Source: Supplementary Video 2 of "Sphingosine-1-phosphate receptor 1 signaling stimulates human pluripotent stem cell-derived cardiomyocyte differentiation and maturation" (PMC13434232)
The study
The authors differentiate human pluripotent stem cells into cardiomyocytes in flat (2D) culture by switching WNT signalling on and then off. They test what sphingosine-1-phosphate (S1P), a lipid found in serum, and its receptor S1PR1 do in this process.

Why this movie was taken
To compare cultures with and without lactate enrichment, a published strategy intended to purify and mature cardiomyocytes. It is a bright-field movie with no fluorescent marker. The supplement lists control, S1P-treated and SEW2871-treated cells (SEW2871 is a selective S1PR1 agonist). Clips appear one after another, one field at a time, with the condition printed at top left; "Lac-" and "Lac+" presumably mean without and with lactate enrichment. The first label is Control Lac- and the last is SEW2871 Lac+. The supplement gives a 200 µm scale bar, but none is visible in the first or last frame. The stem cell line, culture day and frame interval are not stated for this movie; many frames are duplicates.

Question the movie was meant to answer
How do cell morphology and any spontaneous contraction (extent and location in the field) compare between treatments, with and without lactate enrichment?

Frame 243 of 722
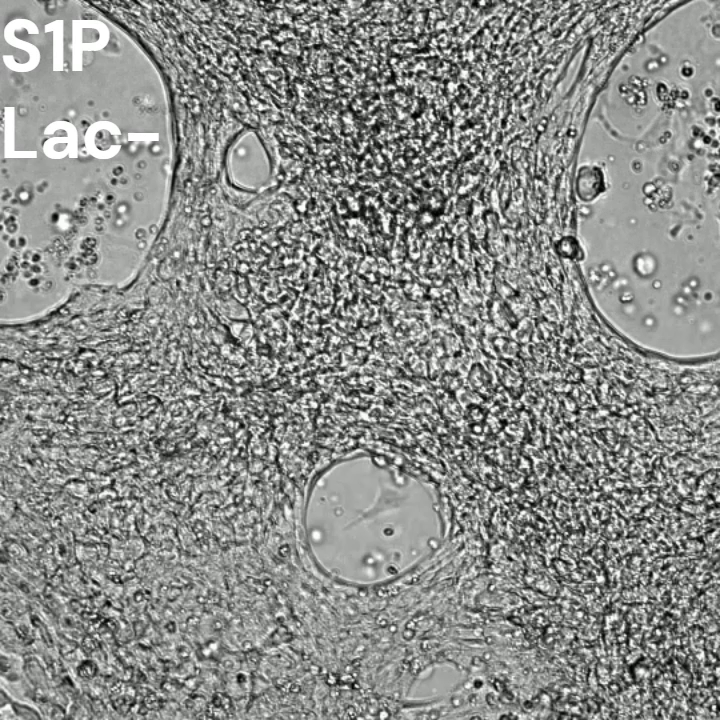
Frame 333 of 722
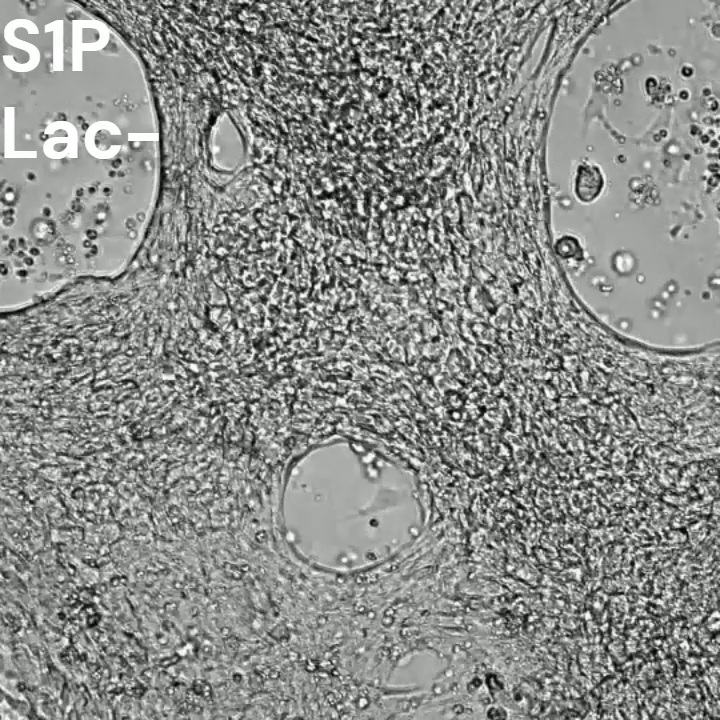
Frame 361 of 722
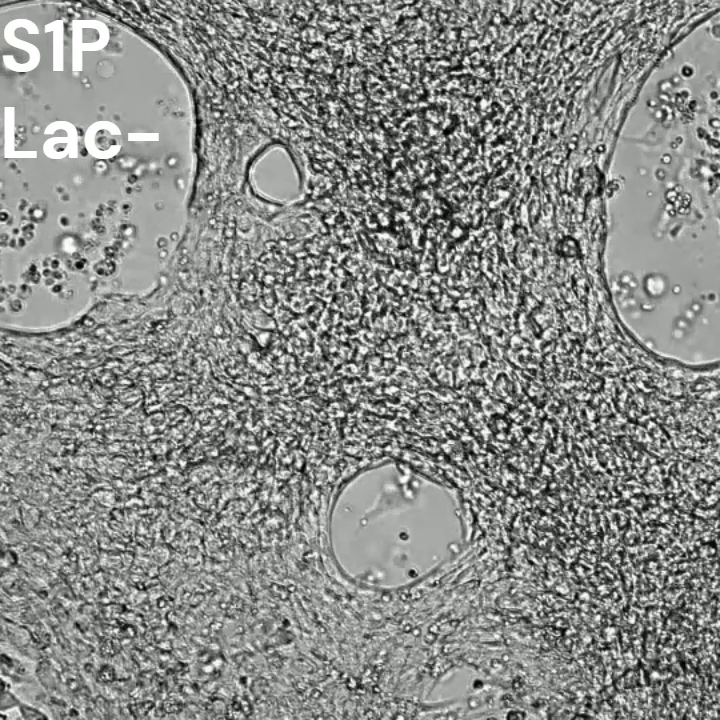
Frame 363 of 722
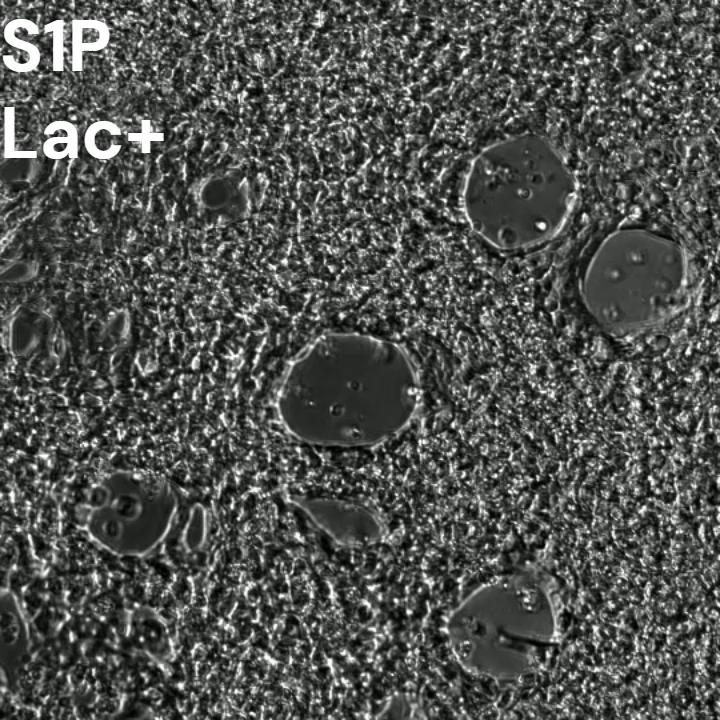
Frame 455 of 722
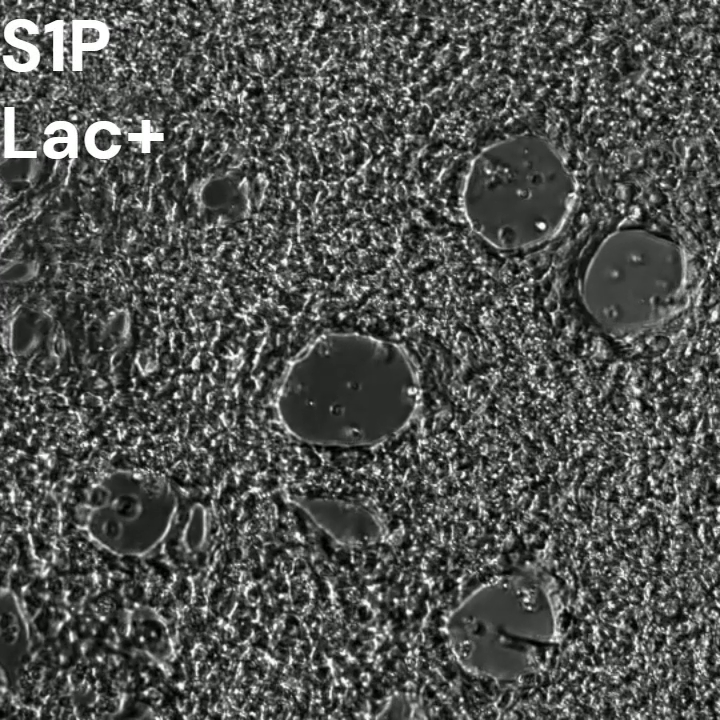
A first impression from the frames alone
Every treated field beats with a spatial phase gradient, including S1P without lactate, where the left side leads. The notes stress staggered motion in two clips. The S1P field without lactate shows it too. At frame 309 the left rim and small opening are near their rightward extreme while the right rim and central opening are only about halfway. At 350 the left tissue is again further along its rightward swing, and at 330 it is further along the leftward swing. The left therefore leads on both strokes, so this is a delay and not just a smaller amplitude. Including the two lactate clips and SEW2871 alone, no treated field moves as one rigid piece. Motion also fills much of the cycle, with little obvious pause in several clips. Cardiomyocyte sheets in other work can carry re-entrant waves that circulate around non-excitable holes, and such waves give regular, pause-free activity. These sheets have holes, so re-entry is a possible alternative to a focal pacemaker, but this is a guess. Viscoelastic lag is simpler.

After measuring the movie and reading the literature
Treated heart-cell sheets beat as travelling ripples
In all four S1P- or SEW2871-treated clips of this movie one side of the heart-cell sheet moves before the other, by about a fifth of a beat across the view, in a smooth ripple that does not circle the holes that lie fully inside the tracked area.

Do the treated sheets beat as one piece, or does one side go first? In 4 of 4 treated clips of this movie one side goes first. In S1P without lactate the left leads: at frame 309 the left third has completed 84% of its rightward swing, the middle 71%, the right 60%; at frame 329, on the way back, the order is the same. Both strokes are delayed alike and both halves of each clip agree. A simulated synchronous sheet with unequal amplitudes gives at most 0.47 file frames of false gradient, against 5.9-8.4 measured. The delay is 18-27% of a beat across the view, and phase is planar (R2 0.95-0.99). Debris in the openings stays put while rims sweep past it, and the leading side differs between clips, so stage shake and camera scanning are excluded.

The claim should not be widened. Three of three beating S1P or SEW2871 clips in the other movies gave no clean plane; the FBS clip did (R2 0.94), and antagonist-treated and knockout-anisomycin clips were also out of phase. It is not specific to S1PR1 agonists. Controls barely move, so they cannot be compared.

Re-entry around openings fully inside the tracked area is very unlikely: phase spans at most a quarter cycle and 0 of 635 overlapping loops wind. Openings cut by the field edge, and circuits outside the view, are untested. The absence of pauses is unsettled, because raw and fitted estimates disagree.

Cause is untested: there is no voltage, calcium or drug data for these fields. The paper's electrode maps show orderly one-way propagation with 10-11 ms across the array, roughly 1% of a beat; the motion lag is far larger over about 0.68 mm or less. Conduction of that speed alone would not explain it, but those were other preparations and I did not find the electrode spacing. Passive drag predicts motion shrinking along the lag: seen in two fields, reversed in two. Local area changes of 6-15% suggest active contraction mixed with mechanical coupling, but strain timing follows the wave in only three of four fields.

Motion waves that depart from electrical order are already published for such sheets (PMC7511828), as are video propagation maps (PMC6895104). What is left is the size of this lag and its mismatch with the paper's own electrical maps: a real, modest case of a known behaviour.

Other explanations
1. Purely passive viscoelastic lag behind a driver on the leading side, about 20%. For: lag far longer than the MEA delay; amplitude falls along the lag in 2 of 4 (S1P Lac+ log slope -1.03 per field, SEW2871 Lac- -0.47). Against: a simple damped diffusive wave predicts -1.1 to -1.7, and amplitude rises along the lag in 2 of 4 (S1P Lac- +0.44, SEW2871 Lac+ +0.38). One simple model only; anchoring, openings and boundaries could change it.
2. Very slow electrical conduction (mm per second), about 10%. Would give planar delays on both strokes; the paper's MEA speaks against it, but in other preparations.
3. Re-entry outside the view, or around openings cut by the field edge, about 7%. Edge-cut openings (both large ones in S1P Lac-, the lower-left and top ones in SEW2871 Lac-) cannot be encircled by tracked tiles, so the loop test does not cover them. The small total phase range argues against edge-cut ones but does not exclude them.
4. Re-entry around openings fully inside the tracked area, about 2%. Against: 0 of 305 plaquettes singular, 0 of 635 closed loops winding (loops overlap, so they are not independent), total phase range 0.16-0.25 of a cycle where circulation needs a full cycle. Rates would be 43-72 bpm at an assumed 30 fps, against 220 bpm in a published re-entrant sheet. Motion phase is not voltage.
5. Stage motion, rolling shutter or tracking error, about 1%. Against: still debris, reversed directions, half-clip agreement, synchronous null.

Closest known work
Nearest: PMC7511828 (opened by keyword): hiPSC-CM sheets with simultaneous field potential and motion vectors. Spontaneous excitation propagated one way, contraction started at multiple sites, relaxation spread from the centre, and contraction order did not match excitation order; under pacing, contraction waves spread from the stimulated site. Same: motion waves in sheets, separable from electrical order. Left as new here: a smooth planar spontaneous motion wave across a field of S1P- or SEW2871-made sheets, its size (18-27% of a cycle), and its mismatch with the source paper's MEA delays.
PMC9299844 (opened by keyword): contraction heterogeneity despite identical action potentials; contraction start spread (IP90) about 20-38 ms. Differs: much smaller spread, if this file plays at 30 fps.
PMC6895104 (opened by keyword): image-correlation maps of contraction synchronicity and propagation, strains up to about 10%. Same type of measurement.
PMC10850789 (opened by keyword): travelling waves in hiPSC-CM sheets around a pillar, 220 bpm; the re-entrant case.
PMC4452796 (opened by keyword): re-entry in rat monolayers, substrate dependent.
PMC7070090 (not opened, abstract only): re-entrant waves in tissue rings.

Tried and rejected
Whole-field phase correlation gave non-monotonic jumps and errors of 0.4-0.6 in deforming sheets; replaced by tile tracking. Raw pause fractions (0.02-0.53) were inconsistent and distorted by sampling, so no claim about pauses is kept. Strain-phase gradients were not used as a wave speed: they agree in direction with displacement in 3 of 4 clips only, and an amplitude peak can also rotate strain phase. Looping was checked: in the treated clips no frame recurs identically. The native-spacing fit collapsed to the 2-frame sampling step in three clips, so the native frame rate is unknown. Tracking in the other movies gave weak fits for 3 of 3 S1P or SEW2871 beating clips.

